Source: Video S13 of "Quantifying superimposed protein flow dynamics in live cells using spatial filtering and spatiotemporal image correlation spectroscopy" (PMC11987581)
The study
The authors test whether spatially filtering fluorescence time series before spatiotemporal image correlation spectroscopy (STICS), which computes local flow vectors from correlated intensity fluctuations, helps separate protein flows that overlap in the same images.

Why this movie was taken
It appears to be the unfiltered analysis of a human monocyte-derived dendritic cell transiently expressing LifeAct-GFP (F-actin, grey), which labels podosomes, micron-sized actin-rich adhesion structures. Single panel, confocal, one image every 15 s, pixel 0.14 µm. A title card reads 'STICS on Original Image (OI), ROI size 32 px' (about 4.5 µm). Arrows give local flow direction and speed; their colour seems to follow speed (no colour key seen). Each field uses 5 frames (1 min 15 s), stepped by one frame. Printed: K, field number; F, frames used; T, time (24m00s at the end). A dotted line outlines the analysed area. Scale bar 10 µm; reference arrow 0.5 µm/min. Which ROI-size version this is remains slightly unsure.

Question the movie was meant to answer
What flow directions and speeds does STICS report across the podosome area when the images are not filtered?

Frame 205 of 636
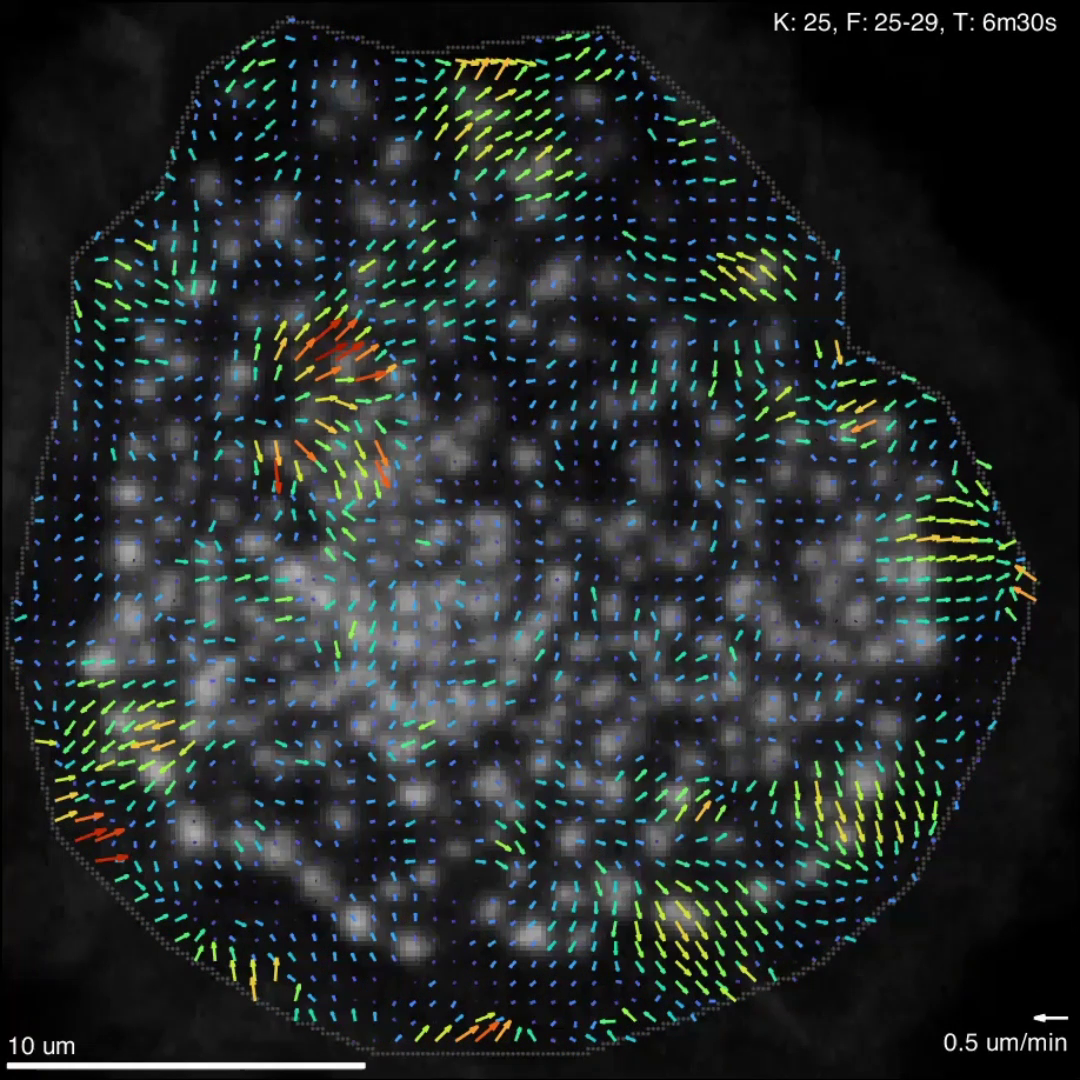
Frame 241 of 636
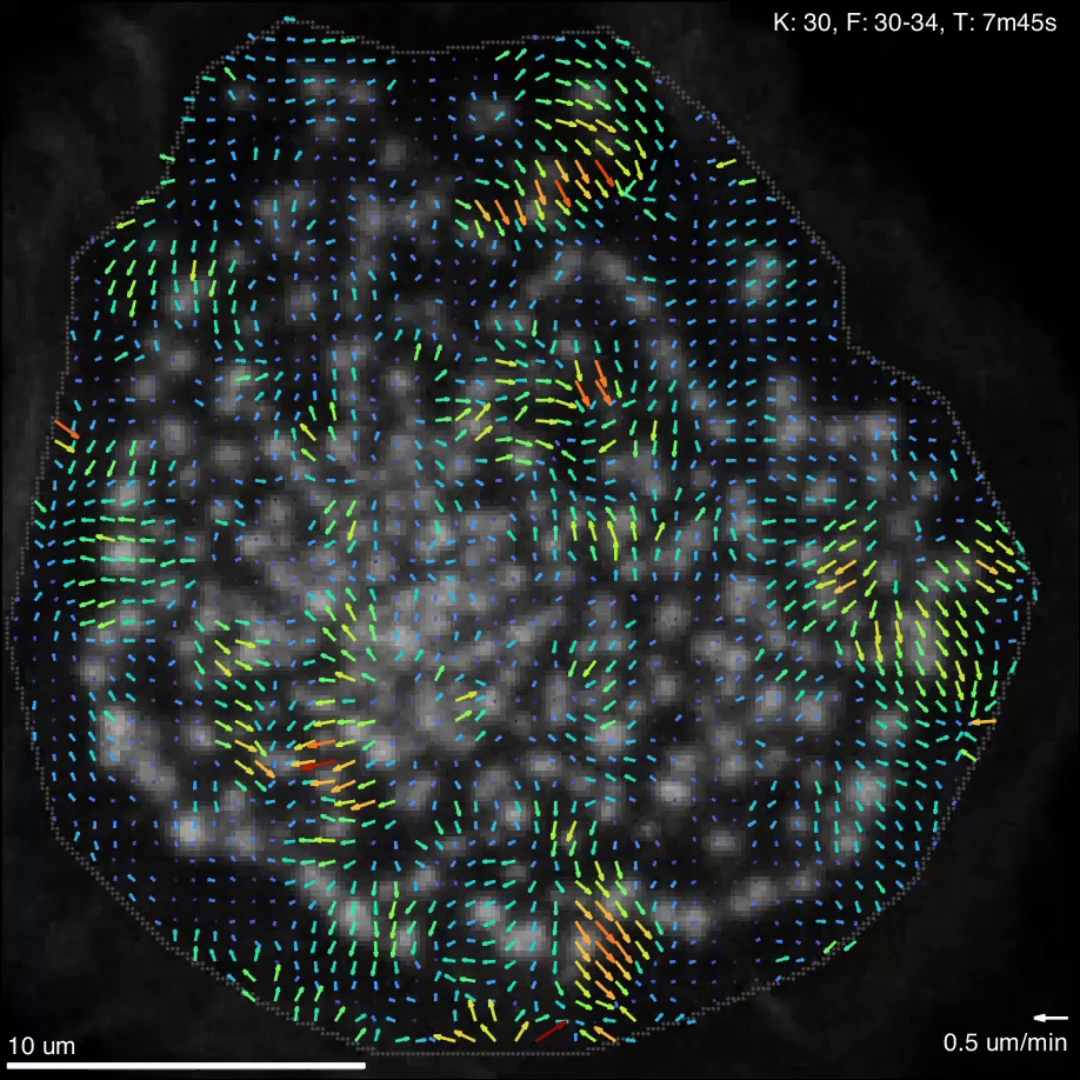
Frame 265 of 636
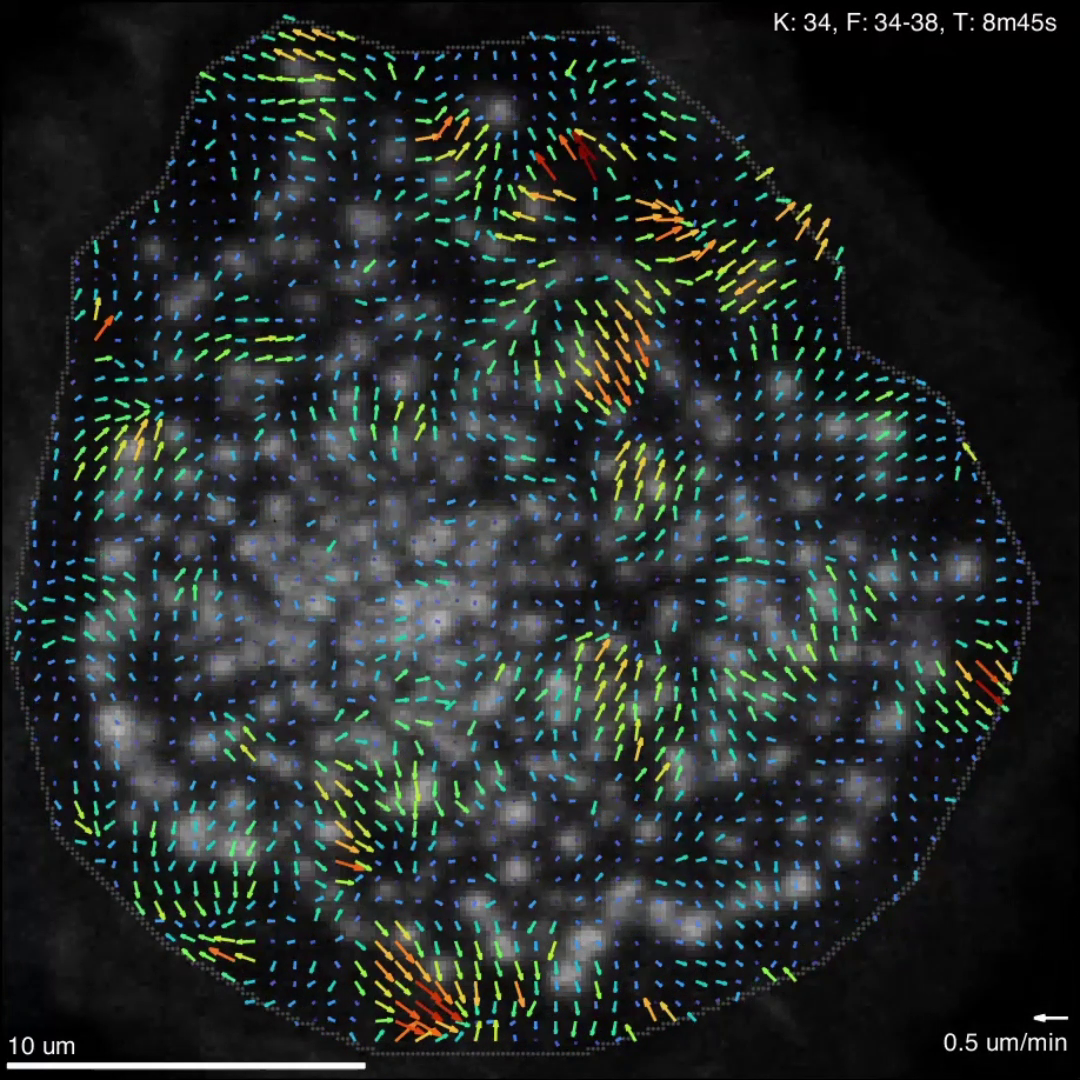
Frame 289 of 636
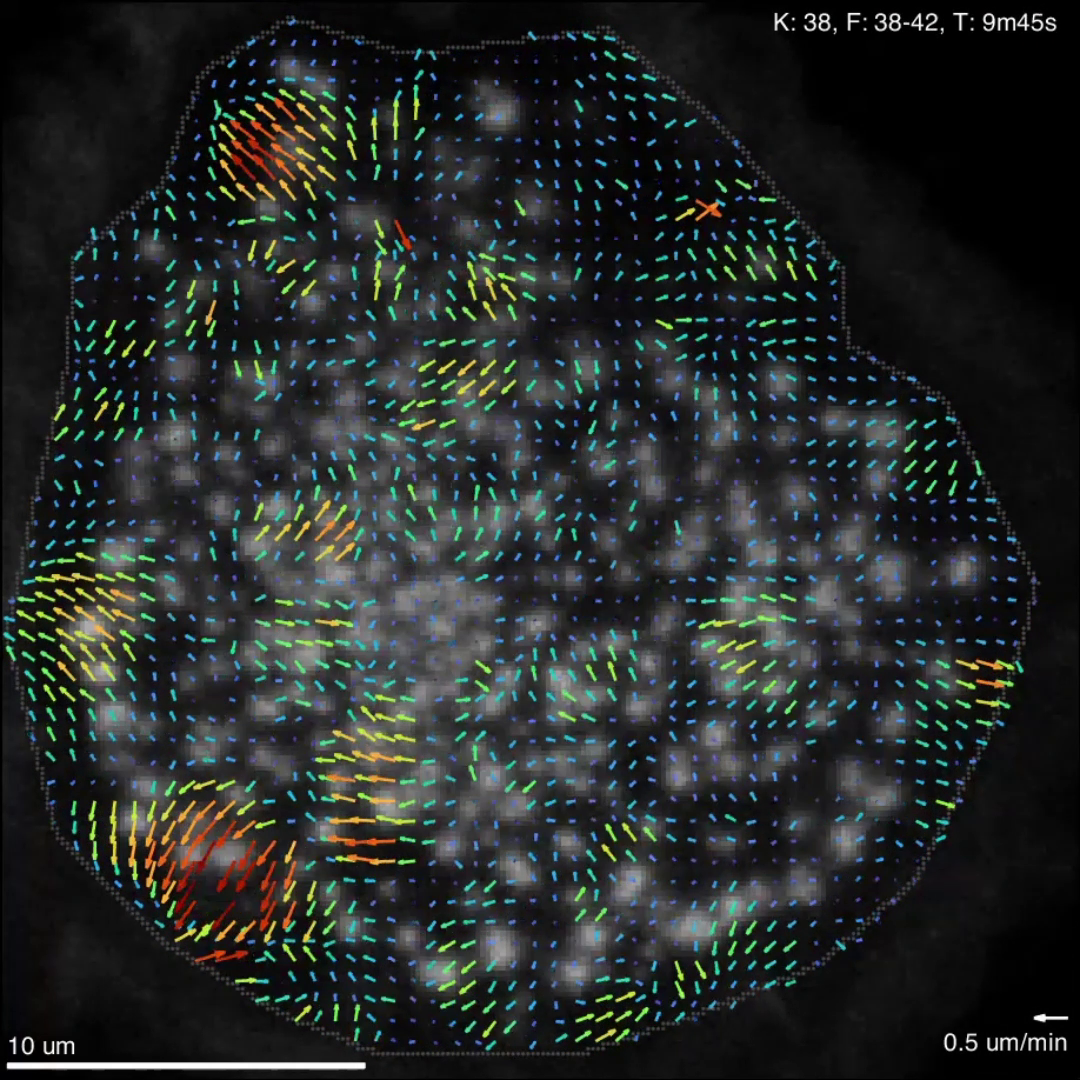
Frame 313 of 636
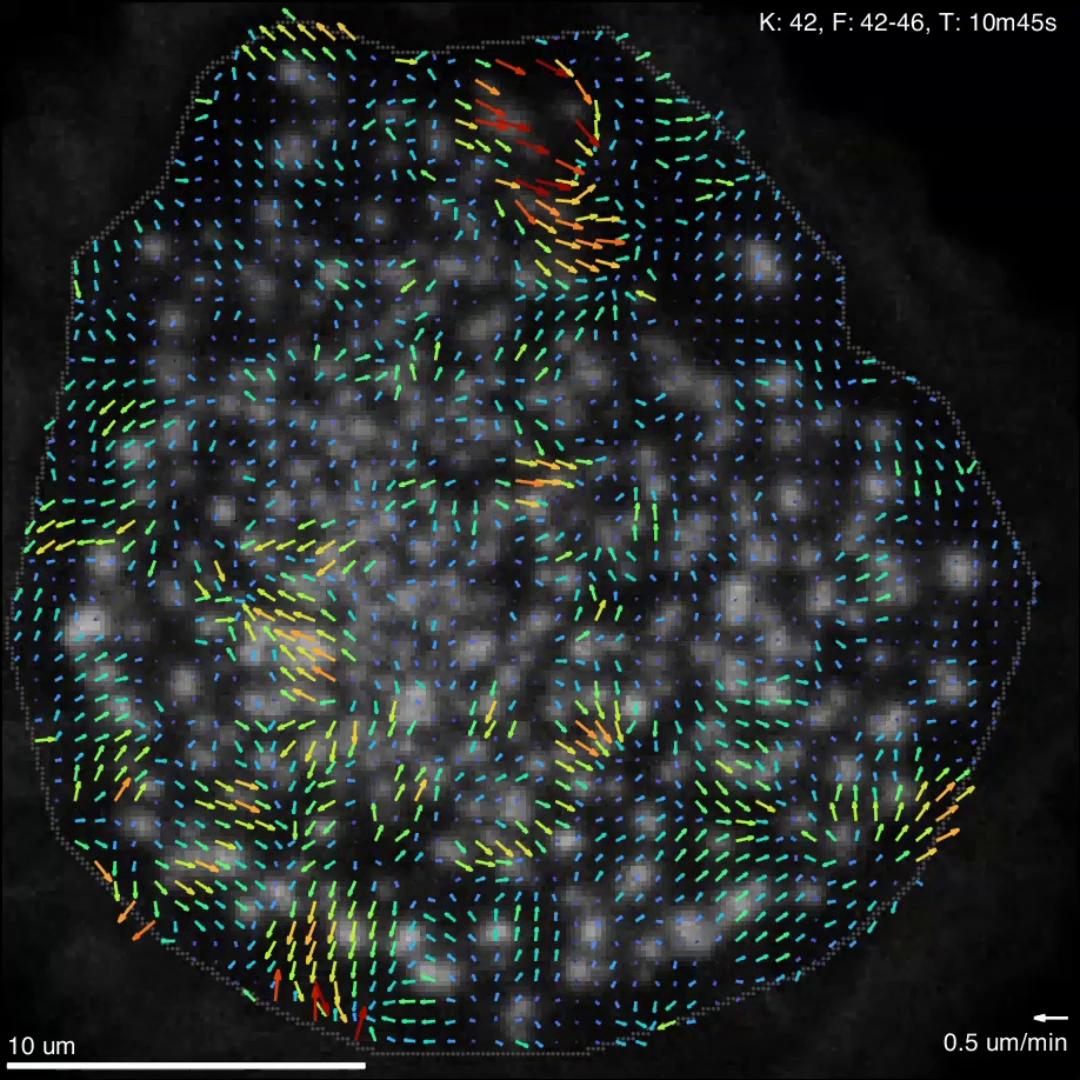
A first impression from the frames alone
Podosome actin loss produces outward-fanning vectors, and actin gain produces converging ones. Seen: vectors fan out where cores vanish (frames 205, 439, 631) and converge where cores reappear (frames 361, 451). The earlier measurement gave a correlation of -0.55 between divergence and local intensity change, which largely disappeared when the two were shifted by minutes. Inference: unfiltered STICS may convert core assembly and disassembly into apparent transport, because a changing intensity gradient shifts the correlation peak. Real spreading or contraction of linked cores would also change local brightness, so cause is not established. If it is turnover, divergence could be used as a label-free map of where podosomes are being built or lost.

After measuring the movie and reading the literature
Fading podosomes look like outward flow
In the flow map of one cell, arrows spread out from places where adhesion actin is fading and point in to places where it is brightening; simulated cores that do not move can draw the same pattern, but too weakly to explain it all, and the real cores also shift in the same sense.

Podosomes are actin-rich adhesions whose cores brighten and fade over minutes while moving little. The movie draws arrows said to show how their actin flows. The first reader saw arrows fan out where cores fade and converge where they brighten, and suspected that turnover was being read as transport.

The pattern is real in this one cell. Another file of the paper is the same cell without arrows, aligned pixel for pixel, so brightness could be measured free of the overlay. Arrow divergence and actin change correlate at -0.46, negative in 68 of 68 fields; the link is gone at a shift of three fields and curl shows none. Of 150 strongest fans 98% sit on falling actin; of 150 strongest sinks about 93% sit on rising actin. Arrows point up the gradient of brightening, and do so too in one myosin cell, more tightly after Gaussian filtering than before.

The cause is only partly settled, and several results speak against turnover alone. Stationary models reach a fifth to two fifths of the speed that real images give in the same pipeline. Flattening the brightness leaves most arrow directions (0.86), and a heterogeneity map, which removes the divergence rule, still matches directions at 0.79. Tracked cores drift outward around 78% of 109 fans and inward around 75% of 101 sinks; in the named frames 4 of 10 tracked events have cores at 70% or more of arrow speed. A movement-only simulation obeys the same rule.

Turnover is nonetheless sufficient for the pattern under one estimator. I rebuilt the analysis with the published window settings and matched printed directions (0.89). After removing all motion, a frozen image modulated by measured brightness, and fixed cores with measured amplitudes, both made fans over loss and sinks over gain and resembled the real arrows. Permuting the amplitudes among cores destroyed the resemblance but kept the rule; constant cores gave almost no flow. The main frame-361 sink is close to pure brightening: its 12 cores do not converge. But versions that subtract the local mean nearly lose the rule for real data and lose it for the frozen image. That the authors' code keeps background is my inference.

What is seen: the sign rule, in one podosome cell. What is untested: the authors' code, travelling waves, births and deaths of cores, other podosome cells. The paper already says that unfiltered vectors mostly reflect intensity fluctuations, and Fig 5 plots converging and diverging fields. Earlier work lists formation, dissolution and polymerisation as possible sources; a later model explains outward spread from depolymerising centres physically. New here are the sign rule in numbers and the stationary-core test: a modest caution. The proposed turnover map adds nothing to measuring brightness directly.

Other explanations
1. Real spreading and contraction of linked cores. For: 109 fans with tracks, cores outward at 60 nm/min, 78% same sign (arrows 155); 101 sinks, inward at 38 nm/min, 75% (arrows 141). In the named frames 8 of 10 tracked events have the same sign and 4 of 10 reach 70% or more of arrow speed (145 of 166, 124 of 127, 99 of 142, 72 of 100 nm/min), which partly meets the first reader's refutation condition. A movement-only simulation at constant core brightness gives own div~dlnI -0.55, cosine 0.60 (strong 0.72), 174 nm/min, faster than any stationary model. Against: the main frame-361 sink has +48 %/min and -107 nm/min in arrows but +3 nm/min in 12 cores; one frame-439 fan has 115 in arrows and -12 in 11 cores; core divergence is weakly tied to dlnI (-0.10) and to arrow divergence (0.24), core direction to arrows at cosine 0.50. Centroid tracking can be pulled by brightening neighbours. Contributor about 75%; sole cause 12%.
2. Travelling actin waves (the authors' noncontiguous flow). A wave is ordered turnover, so compatible. Fixed cores with permuted traces still give fans and sinks, so fans do not prove propagation. Waves were not simulated or tested; about 50% also present.
3. Noise, drift or edge effects. Against: no curl link, 68 of 68 fields negative, loss with time shift, 6 nm/min for unchanging cores. Under 3%.
4. The 'unfiltered' movie shows filtered data. Against: unfiltered STICS gives 0.89 direction match. Under 5%.

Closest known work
Nearest: PMC11987581 (source, opened). Same: unfiltered vectors mostly follow intensity fluctuations. Left as new: the sign rule (fans on loss, sinks on gain) with numbers, and the stationary-core test, in one cell.
PMC5062568 (Nat Commun 2016, passages read): twSTICS in DC podosomes. Same: lists podosome formation and dissolution and actin polymerisation/depolymerisation among what vectors may report, defines flow as directionality of fluorescent features, finds from WASP that core movements contribute only partly, and CytoD lowers flow. Differs: no divergence against gain or loss in the passages read.
PMC10202956 (Nat Commun 2023, passages read): G-actin from depolymerising central podosomes diffuses outward and makes neighbours grow; STICS is used for wave propagation and said to minimise lateral displacement. My inference: it would also predict outward vectors at fading centres. No estimator bias is discussed in the passages read.
Brightness-change bias in correlation or optical-flow velocimetry is recalled from memory; three searches returned no paper on it for STICS and none of those results was opened, so absence from print is not established.

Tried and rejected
Immobile subtraction within the 5-frame TOI (cosine to printed arrows 0.51 or less) and full-series mean subtraction (at most 0.82) fit worse than none, as did a 21-frame moving average. ROI 12, 16, 20, 24 and 40 px do not fit better than 32, and shifts in space or time fit worse, so misregistration is not the cause. Circular and zero-padded mean-subtracted correlations match directions but not the divergence link; stationary cores under the earlier circular pipeline gave +0.06 and the frozen image -0.03. Checks returned nothing. Divergence as a label-free turnover map is rejected as useful: it needs the same fluorescence, correlates only -0.46, and d lnI/dt comes straight from the same frames. Not done: the authors' code, births and deaths of single cores, simulated travelling waves, a second podosome cell. Core tracks cover 68 of 92 fields; nulls used 8 fields.

